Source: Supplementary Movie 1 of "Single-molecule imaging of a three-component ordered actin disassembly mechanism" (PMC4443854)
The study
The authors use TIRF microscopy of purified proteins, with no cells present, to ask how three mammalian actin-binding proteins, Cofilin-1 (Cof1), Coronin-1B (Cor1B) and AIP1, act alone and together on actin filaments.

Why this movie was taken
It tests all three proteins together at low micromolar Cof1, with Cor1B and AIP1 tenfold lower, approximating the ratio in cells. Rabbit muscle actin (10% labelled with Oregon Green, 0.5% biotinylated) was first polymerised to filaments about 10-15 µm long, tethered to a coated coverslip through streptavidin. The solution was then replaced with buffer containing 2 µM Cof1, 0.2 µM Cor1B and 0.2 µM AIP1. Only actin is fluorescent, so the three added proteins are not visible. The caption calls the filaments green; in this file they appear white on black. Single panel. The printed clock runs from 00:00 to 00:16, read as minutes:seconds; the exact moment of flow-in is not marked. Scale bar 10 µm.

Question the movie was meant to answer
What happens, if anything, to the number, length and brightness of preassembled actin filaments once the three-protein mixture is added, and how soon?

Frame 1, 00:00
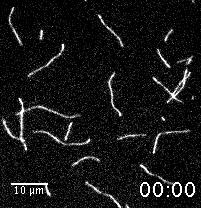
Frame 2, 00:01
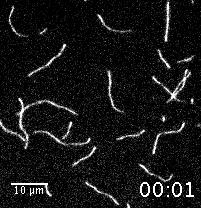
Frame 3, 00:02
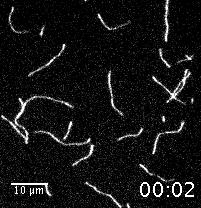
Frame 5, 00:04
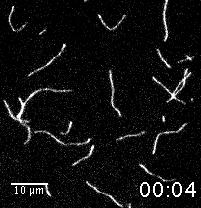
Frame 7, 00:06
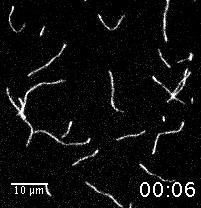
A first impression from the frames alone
Free arms are held to one side for about six seconds, and several relax or reverse in the frame where severing appears. Seen: between 00:00 and 00:01 the free ends of at least four filaments swing toward the top of the field. Most stay there through 00:06, and the arched arm keeps climbing. The U and V shapes form from nearly straight filaments and persist for several frames. At 00:07 the angled filament's right arm and the short lower filament drop back, the arched arm flips its curvature, and the background jumps. Established: bare actin has a persistence length near 10 µm, and cofilin lowers it several-fold. A sustained U-turn over about 5 µm would cost roughly 10 kT for bare actin, so thermal bending alone is a poor explanation. Inference: either steady flow loaded the arms and changed at 00:07, or the filaments were already softened by cofilin. If flow did change then, part of the first burst of cuts could be mechanical, and 00:07 could mark an exchange event. My earlier notes treated this motion as mostly random after 00:02, and the persistent bias argues against that.

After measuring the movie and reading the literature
Buffer flow bends loose filament arms before severing
As the protein mixture is washed in, nine of ten clearly moving filament ends swing the same way and several stay bent until cutting starts, most likely because the flow pushes them, while the apparent springing back is largely bent ends being cut off.

The control that would settle the cause, the same exchange with buffer alone and tracer beads, does not exist among the paper's movies, so flow is inferred here and was never measured.

What is seen: filaments are held to the glass at sparse points and have loose arms. Between the first two frames 9 of 10 clearly moving ends swing toward the top of the field and none goes down, while anchored parts stay fixed. Ten followed tips on nine filaments all lie above their starts by frame 7, by about 4 um on average. Four keep climbing and six hold level. Over all ends, later motion is mostly incoherent, so this is one early step that is held, with a few long arms still bending.

The reported relaxation at 00:07 is mostly a misreading. The angled and short filaments lose contour length and have new pieces beside them; the arch has been cut and its remainder opens to the top. Those pieces were matched by position and not tracked. In favour of some relaxation, the short filament dropped one frame earlier while uncut, and moved ends were 5 up/6 down and 5 up/7 down in the last two steps. Flow may have weakened by then; reversal is unlikely.

Drag from solution exchange explains the first step best. The paper's figure sets movie frame 1 at zero seconds after flow-in, background falls through frames 1-7, and filament signal mostly does not, although one band lost about a quarter. Methylcellulose in the buffer would slow recovery. Cofilin softening may help but gives no direction. Against a simple picture, filaments at the top disappear faster. The frame-8 background jump is real, of unsettled cause.

The figure and the movie clock differ twofold, so the hold lasted about three or six seconds.

Movie 2, the one other movie that could be measured, shows no comparable swing, but its 5 s frames would miss one.

Did bends place the first cuts? Only in 2 of 6 filaments does the cut lie near the sharpest bend; the other four look ordinary. The pooled p of 0.012-0.028 was found after the fact. Reviews already report flow bending anchored filaments and faster ADF/cofilin severing of bends, and flow alone did not change ADF severing of aligned filaments. Fig. 1a shows the bent arms without comment. This is an expected side effect of flow-in, worth a caution for the first seconds of fast severing assays.

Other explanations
1) Flow weakened or stopped around frames 6-8 and short arms relaxed: about 35%, compatible with drag at the start. For: the short filament drops before any cut; the up bias is gone in 6->7 and 7->8; the background transient. Against its strong form (reversal, under 10%): loss of contour, fragments, and U/V/arch pieces still on the top side.
2) Cofilin softening as sole cause: about 8%. It has no direction. As a helper it is untested because only actin is visible.
3) Thermal motion alone: under 3% for frames 1->2 (9 up, 0 down); it may explain much of the small motion after frame 2.
4) Stage drift: under 1%.
5) Frame-8 background jump: passing labelled actin about 50%, optical or focus disturbance about 35%, other 15%. A uniform gain rise is disfavoured because filament signal was about 0.5-1.2 of frame 7, lowest at the top.
6) Purely mechanical breakage: under 5%. Measured curvature peaks at about 0.8-0.9 rad/um, mild for bare actin, and bent filaments stayed whole for several frames.

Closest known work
Nearest opened: PMC7109186, a microfluidics review: flow drags and aligns anchored filaments, can bend them at an anchor, and of two filaments the more sharply bent is severed faster by ADF/cofilin (Fig. 2g legend; citing Wioland 2019). Same: drag on a free arm, cuts near bends. Differs: controlled steady flow and ADF/cofilin alone, versus an uncontrolled exchange with Cor1B and AIP1. Left as new: only the protein mixture, and the weak hint in six filaments.
PMC10111394 (opened), review: cofilin severs bent regions more efficiently.
PMC5505869 (opened): flow of 50-100 um/s on aligned end-anchored filaments had no effect on ADF severing, which counts against tension as a major factor; sharp bends are not tested there.
PMC6377502 (Wioland 2019): not in the open collection, known only through the reviews.

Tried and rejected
Drift: rejected. Bleaching as the main cause of background decay: disfavoured, not excluded. Reversal at 00:07: disfavoured. Movie 2 as a repeat: negative. Scattered low p values there (Cof1+Cor1B 2->3 p=0.008; Cof1+AIP1 2->3 p=0.006 and 13->14 p=0.017; all3 10->11 p=0.014, 11->12 p=0.006, 13->14 p=0.003) show that this nominal Rayleigh test yields some low values without a sustained swing, so p<0.01 alone is weak; the stronger facts in Movie 1 are 9 up/0 down and the size. Movies 3 and 6 unusable. Top-to-bottom loss gradient: confounded with which filaments were bent. Cuts at bends: carried by two filaments.

